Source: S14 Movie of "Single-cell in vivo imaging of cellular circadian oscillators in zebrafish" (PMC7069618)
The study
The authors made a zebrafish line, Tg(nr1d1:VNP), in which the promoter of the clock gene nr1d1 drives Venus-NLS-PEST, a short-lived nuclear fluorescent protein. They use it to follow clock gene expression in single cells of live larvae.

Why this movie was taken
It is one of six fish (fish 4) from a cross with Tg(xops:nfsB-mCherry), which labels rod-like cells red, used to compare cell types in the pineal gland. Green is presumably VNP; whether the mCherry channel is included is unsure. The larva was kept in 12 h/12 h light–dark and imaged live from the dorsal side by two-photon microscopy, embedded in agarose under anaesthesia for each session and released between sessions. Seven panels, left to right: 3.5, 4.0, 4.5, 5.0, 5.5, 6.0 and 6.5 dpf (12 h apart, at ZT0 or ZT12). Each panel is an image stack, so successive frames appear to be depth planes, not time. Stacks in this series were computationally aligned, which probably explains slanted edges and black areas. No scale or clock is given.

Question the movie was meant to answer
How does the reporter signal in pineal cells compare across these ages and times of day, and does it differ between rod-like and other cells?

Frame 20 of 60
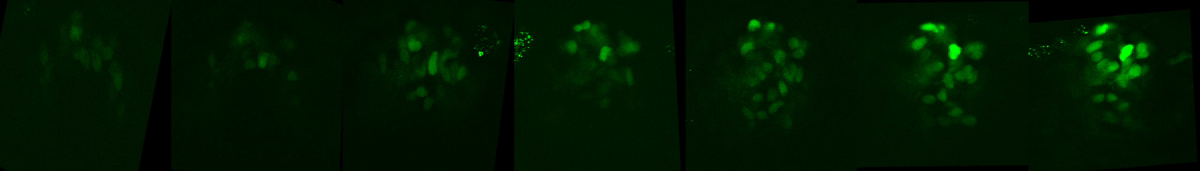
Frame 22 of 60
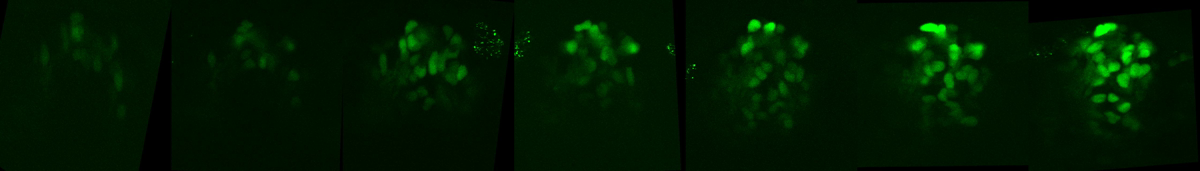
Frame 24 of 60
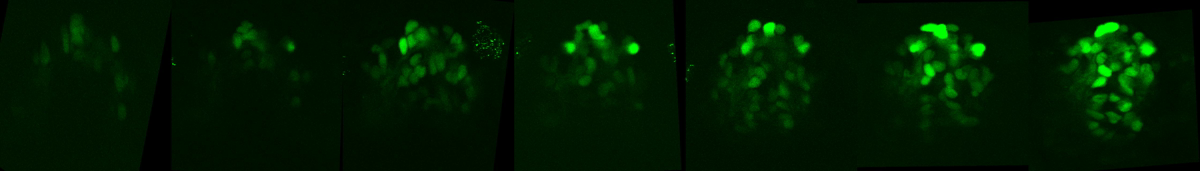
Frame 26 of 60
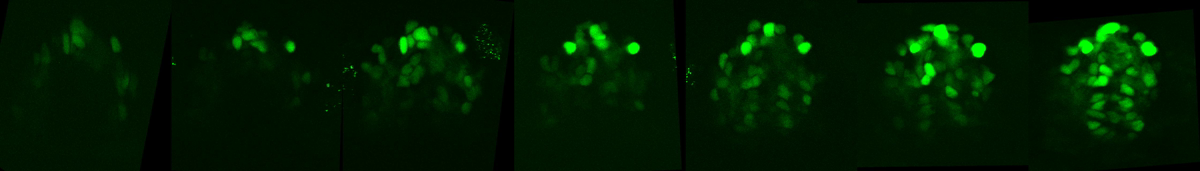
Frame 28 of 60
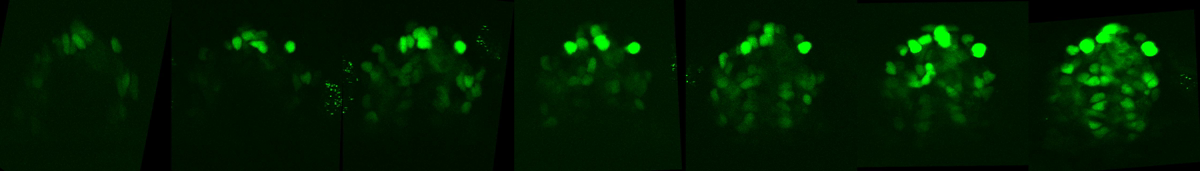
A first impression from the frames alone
Moderately reporting cells dip at 5.0 dpf while the strongest cells do not. The frames show many more plainly reporting nuclei at 4.5 and 5.5 than at 5.0 dpf through most of the gland, while the end, flank and deep inner leaders stay as strong or get stronger. My earlier comparison over full depth gave a fall of about 40% in middle-rank nuclei, and the bright-to-middle contrast was about tenfold at 4.0 and 5.0 but about fivefold at 4.5 and 5.5 dpf. A uniform change in laser power or clarity would move both groups together, apart from saturation. Inference: cell groups differ in rhythm amplitude, phase or non-rhythmic baseline. The lack of a matching fall at 6.0 dpf is a real weakness; a maturation rise could mask it.

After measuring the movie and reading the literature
Most pineal cells dim at dawn, brightest don't
At the day-5 dawn session about four in five measurable mid-brightness pineal cells are dimmer than at both neighbouring dusks, typically by half, while only 1 of the 5 or 6 brightest cells that can be measured is; the source paper already plots this contrast as rod-like versus other cells.

Each panel shows the same pineal gland 12 hours apart: whole-number ages at dawn, half-ages at dusk. The paper finds most cells brighter at dusk. The question was whether the fall at 5.0 dpf spares the strongest cells.

The limits come first. Four or five of the ten brightest nuclei are clipped by the display in the panels compared, so the sparing is counted on few cells. No red channel is usable, so rod-like identity is untested. Two time points a day cannot separate amplitude from phase.

Within these limits the observation holds. Of 47 unsaturated mid-rank nuclei, 39 are dimmer at 5.0 dpf than at both neighbouring dusks, and the typical fall is about half; among unsaturated leaders 1 of 5 is, or 1 of 6 by another ranking. Some of those six are poor leaders, having faded by 5.0 or 5.5 dpf. Cells just below the top tenth behave like the middle, so this is a gradient and not two clean groups. Unsaturated voxels in and around leaders agree. A dim session is unlikely: background is not lower at 5.0 and the dip is unrelated to depth. At 6.0 dpf only the dimmer nuclei dip.

In S5, 0 of 7 (or 2 of 9) unsaturated leaders dip against 38 of 79 (or 35 of 78) mid-rank cells; in S16 the mid-rank dip is present but only two leaders are unsaturated and one dips, so sparing is not testable there. S6 repeats the S5 file. One dark-raised fish shows no graded dip. In S3, imaged hourly and essentially unsaturated, all classes begin low and rise, the brightest tenth least. The leaders are thus weakly rhythmic, not without rhythm, which is why I call the first reader's interpretation partly supported. Against a simple rule, relative amplitude in S3 is unrelated to mean level for a plain cosine, and in S5 the dip is unrelated to 6.5 dpf brightness among unsaturated cells.

The source paper reports the result. Fig 3f, from the series that includes this movie, shows rod-like cells reaching a plateau while others zigzag; Fig 4 shows lower relative amplitude in high-baseline cells; Fig 1e shows the pineal average falling at 5.0. A reviewer raised saturation, and the authors conceded some.

What remains is small: checks on unsaturated cells, and a possible later peak in bright cells from one fish, which the paper's clusters contradict. Interest as a new lead is low.

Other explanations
1. Saturation hides a leader dip: contributes; about 0.15 as the whole explanation. For: 4-5 of 10 leaders clipped in S14, 7 of 9 in S16, 7-9 of 16 in S5; a reviewer raised it and the authors concede 5-10% saturated cells in the rod-like set. Against: unsaturated leaders in S14 and S5 mostly do not dip; flank voxels do not; S3 is essentially unsaturated and its brightest cells still rise least. 
2. Session-wide power or clarity change at 5.0 (<0.05). Against: leaders do not fall, background not lower, no depth link, other fish agree. No true non-circadian reference was available. 
3. Later phase in bright cells (0.1-0.15 as a contributor). For: S3 mean vs phase rho 0.43, 0.29 with linear trend. Against: one fish, one cycle, phase and developmental rise confounded; paper finds no phase difference between baseline clusters. 
4. Regression to the mean or seed bias (<0.05). Against: ranks come from panels outside D5; seeding from the 5.0 panel alone still gives -0.58 to -0.74 in middle ranks by 6.0 brightness, though only -0.07 in the 25-50% rank by 4.0 brightness, which goes against it.

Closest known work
Nearest opened: PMC7069618 (source). Same fish series, same contrast, same explanation; it groups by mCherry marker or cluster, here by brightness rank. What is left as new: only unsaturated-cell and flank-voxel checks on one published claim, and the note that S6 duplicates S5. Not opened: Westermark 2016, the source's reference 25 for the negative mean versus relative amplitude relation in mouse (known only via the source; not found); PMC6868821 (abstract only), transcription level and rhythmic amplitude positively correlated across mouse organs, gene/organ level; PMC546037 (abstract only), light-dependent per3 luciferase rhythm in whole larvae.

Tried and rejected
First segmentation gave 54-62 seeds, too few; relaxed to 97. Saturation as the whole cause: argued against, not excluded for clipped cells. Global dimming: rejected. S6 as a replicate: rejected, 60 of 60 frames equal S5. S16 as a test of unsaturated leaders: fails, n=2. 'Brighter means lower relative amplitude' in S3: not significant for a plain cosine. Identifying leaders by mCherry: impossible from this file. Raw-stack or non-circadian-reference tests asked for by the first reader: data not available.

